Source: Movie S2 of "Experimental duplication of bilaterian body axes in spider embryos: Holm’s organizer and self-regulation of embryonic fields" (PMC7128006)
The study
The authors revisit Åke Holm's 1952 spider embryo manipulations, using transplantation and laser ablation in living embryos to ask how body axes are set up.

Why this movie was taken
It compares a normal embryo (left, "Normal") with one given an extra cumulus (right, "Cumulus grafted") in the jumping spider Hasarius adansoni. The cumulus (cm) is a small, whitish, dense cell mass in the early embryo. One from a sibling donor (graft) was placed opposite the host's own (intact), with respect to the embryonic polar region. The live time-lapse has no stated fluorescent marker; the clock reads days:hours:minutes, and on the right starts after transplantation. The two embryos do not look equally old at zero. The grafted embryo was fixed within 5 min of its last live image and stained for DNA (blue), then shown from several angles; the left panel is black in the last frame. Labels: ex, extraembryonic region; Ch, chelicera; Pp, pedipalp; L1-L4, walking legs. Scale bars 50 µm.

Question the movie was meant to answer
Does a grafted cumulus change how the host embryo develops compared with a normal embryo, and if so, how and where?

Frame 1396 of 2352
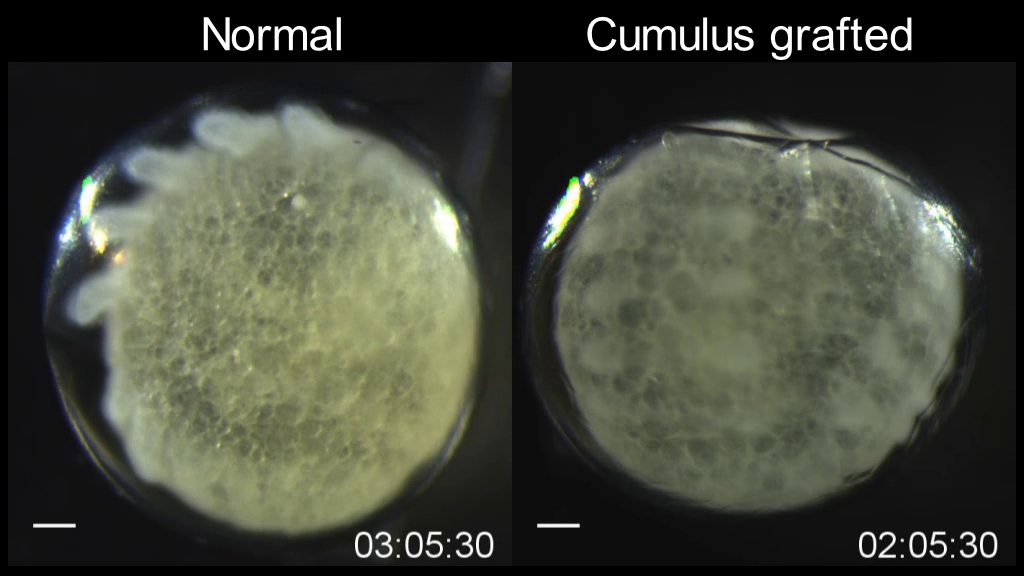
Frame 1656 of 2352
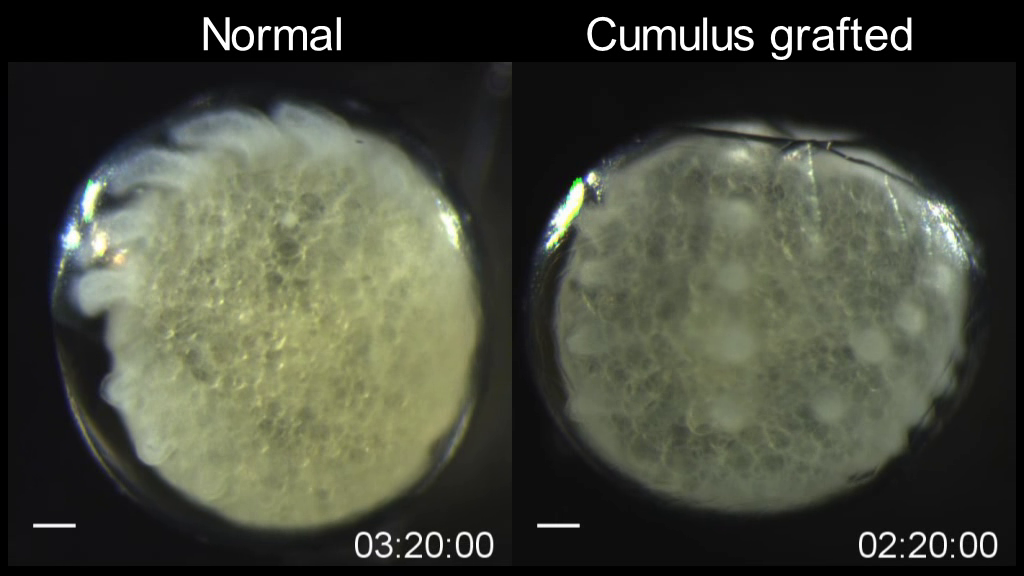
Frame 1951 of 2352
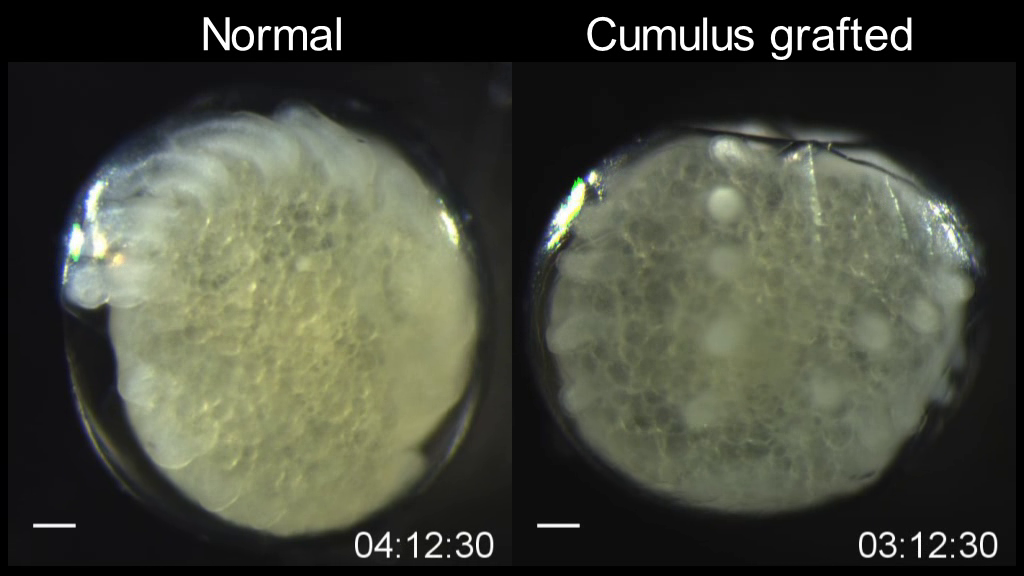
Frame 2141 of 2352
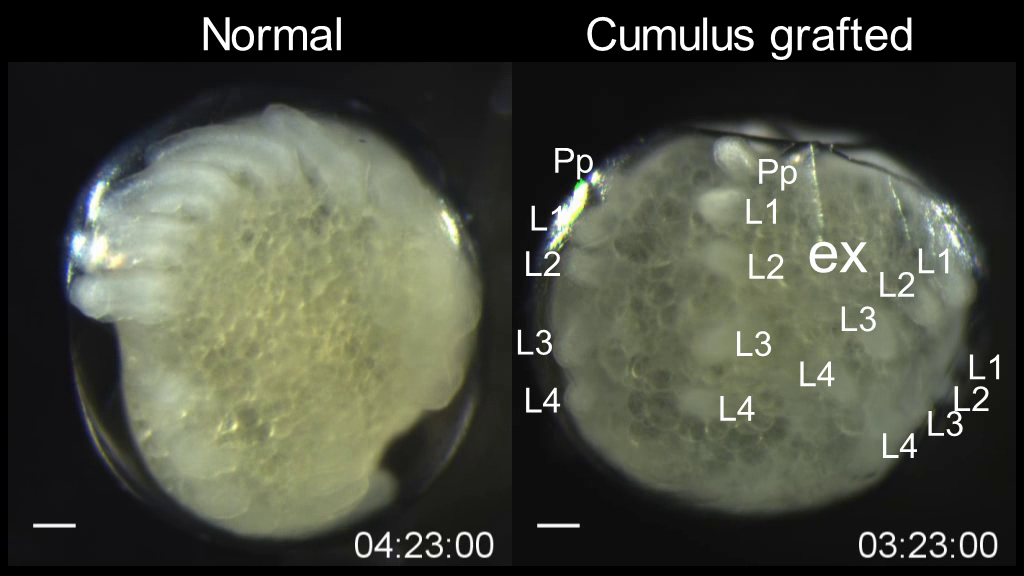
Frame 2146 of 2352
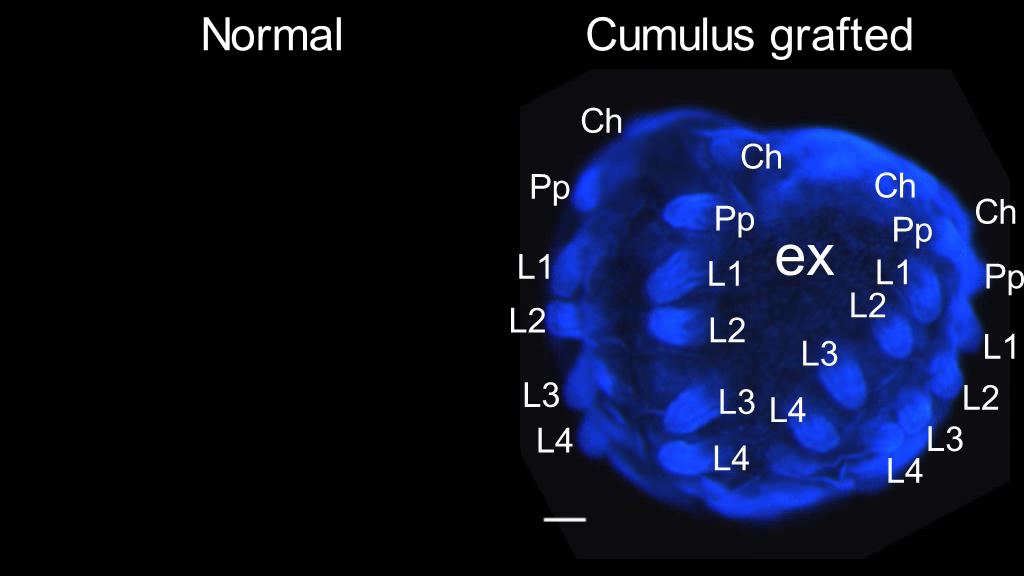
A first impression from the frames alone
The grafted host makes all its appendages, but they stay short, and the lag behind the normal embryo seems to grow. Seen: the two clocks run about 24 h apart once the host starts, and early events are only a few hours out of step (first ex label near 33 h in the normal embryo, by 12 h 40 min after grafting in the host). By 77 h the normal legs are finger-like, and at about 119 h they are long, curved and overlapping. At the matching host time (95 h) the stained host still carries short oval buds, and its outer rows seen in profile barely project. Yolk mesh also stays broadly exposed in the host while body-wall tissue spreads over it in the normal embryo. Inference: segment identity is duplicated fully while outgrowth and dorsal closure lag, perhaps because two bands share one embryo's cells, or because surgery progressively slows development. End-on viewing hides length in the inner rows but less so at the margins.

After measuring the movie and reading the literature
Twinned spider embryo falls behind; its legs stay short
In one jumping-spider embryo given a second organiser, all four rows of limbs formed, but the limbs measured were no longer than those of the one normal embryo about 40 hours earlier on the aligned clock, and why is untested.

Untested first: there is one grafted embryo, one normal embryo, no sham and no stated temperature, so the film cannot give the cause of what follows.

The graft answers the movie's question. A second cumulus is followed by two sets of axes, with chelicera, pedipalp and four legs labelled in 4 of 4 half-rows. The first reader asked whether those limbs are short and whether the embryo falls progressively behind.

Short limbs are seen. Bars and embryo diameters agree between panels and after fixation. The normal leg grows from about 20 µm at 64 h to 67 µm at 77 h and about 180 µm at 119 h. In the host fixed at 95 h, aligned with 119 h, 6 of 6 traced shafts are 44-85 µm and segmented buds are smaller still. Several project sideways in the stained views, so end-on viewing does not explain it. The match is with the normal at about 77-82 h, roughly 40 h earlier.

A growing lag is seen less securely. Extraembryonic tissue is annotated in step on the 24 h offset in the figures, although the movie labels it 3-4 h later in the host. Buds are about 8-12 h late by eye, from different viewpoints. Limb length is about 40 h late. The yolk-exposure claim is not safe, because the two embryos are seen from different sides.

Cause is inference. Host shafts are not narrower than normal ones (38-51 against 37-42 µm), which fits young limbs better than miniature ones. Whether head and opisthosoma are equally young was not measured, so a limb-specific fault is not excluded. Movie S3 is a parallel in another species: the laser twin shows bulges at 26 h while its untreated sibling is nearly smooth, then has short buds at 68 h beside long legs. The Fig. 4 legend says that the untreated embryo develops much more rapidly. That twin is both injured and doubled. Against injury as the whole answer, the off-target laser embryo of Movie S1 stayed single and made long legs, without an untreated comparison. Against a cost of twinning, tarantula twins reached stage 12 with no delay mentioned in the section read.

I judge slow development after manipulation most likely (about 60%), with recording conditions next (about 20%). The short buds are in Fig. 3, and slow development is stated for the paper's other twin. What is left is a measured lag in one embryo: a caution against comparing twin and control by clock time. Sham-grafted siblings at one temperature would decide the cause.

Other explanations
1) Temperature, clutch or recording conditions: about 20%. FOR: no temperature or sibling status stated for the normal; different colour balance; uncorrelated jitter and brightness, which does not prove separate sessions. AGAINST: one constant slower rate fits poorly to a 1.3-1.4-fold interval followed by a 2-3-fold one, but the intermediate point is by eye, and the authors may have chosen the 24 h alignment.
2) Twinning cost, two germ bands sharing one blastoderm: about 10%. FOR: the S3 twin lags; the injured but single embryo in Movie S1 made long legs. AGAINST: host limbs not narrower; tarantula cumulus twins reached stage 12 with no delay mentioned in the section read. Cell number untested.
3) Limb outgrowth specifically impaired in an otherwise normally aged embryo: about 8%. AGAINST: host buds appear late too. Not excluded, since head and opisthosoma were not staged.
4) Foreshortening or magnification: about 2%. AGAINST: same scale and diameter, several stained angles.

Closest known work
PMC7128006 (opened, source) is nearest: same embryo, and the authors state for their laser-made twin that the untreated embryo develops much more rapidly. Different: Parasteatoda, laser, not graft. Left as new: only limb lengths and a rough lag curve for one grafted Hasarius. PMC7128004 (opened; passages and cumulus-graft section): about 50 tarantula grafts, 12 complete or partial twins, limbs duplicated, followed to stage 12; no timing comparison in the parts read. PMC5574703 (opened, passages): reviews cumulus grafting and spontaneous twinning; nothing on limb timing there. PMC3377588 (not opened; abstract opening): halved mouse embryos keep 'the same strict clock', a contrast from another animal. Holm 1952 not available.

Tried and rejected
Shared recording session: no correlation between panels at lag zero distinct from other lags, uninformative about clutch. 3D length: stained footage is a few still angles held for many frames, not a sweep. Automatic segmentation merged limbs at the margin, so shafts were hand-traced. Brightness gave no clean ex onset in the normal because the cumulus crosses the patch. Width profiles failed for 2 of 7 host shafts. My earlier statements that the whole host looks young and that normal width matched by eye were replaced: the first is untested, the second measured in a check. Dorsal-closure lag dropped because views differ. Searches for twin growth delay in arthropods and jumping-spider staging gave no direct match.

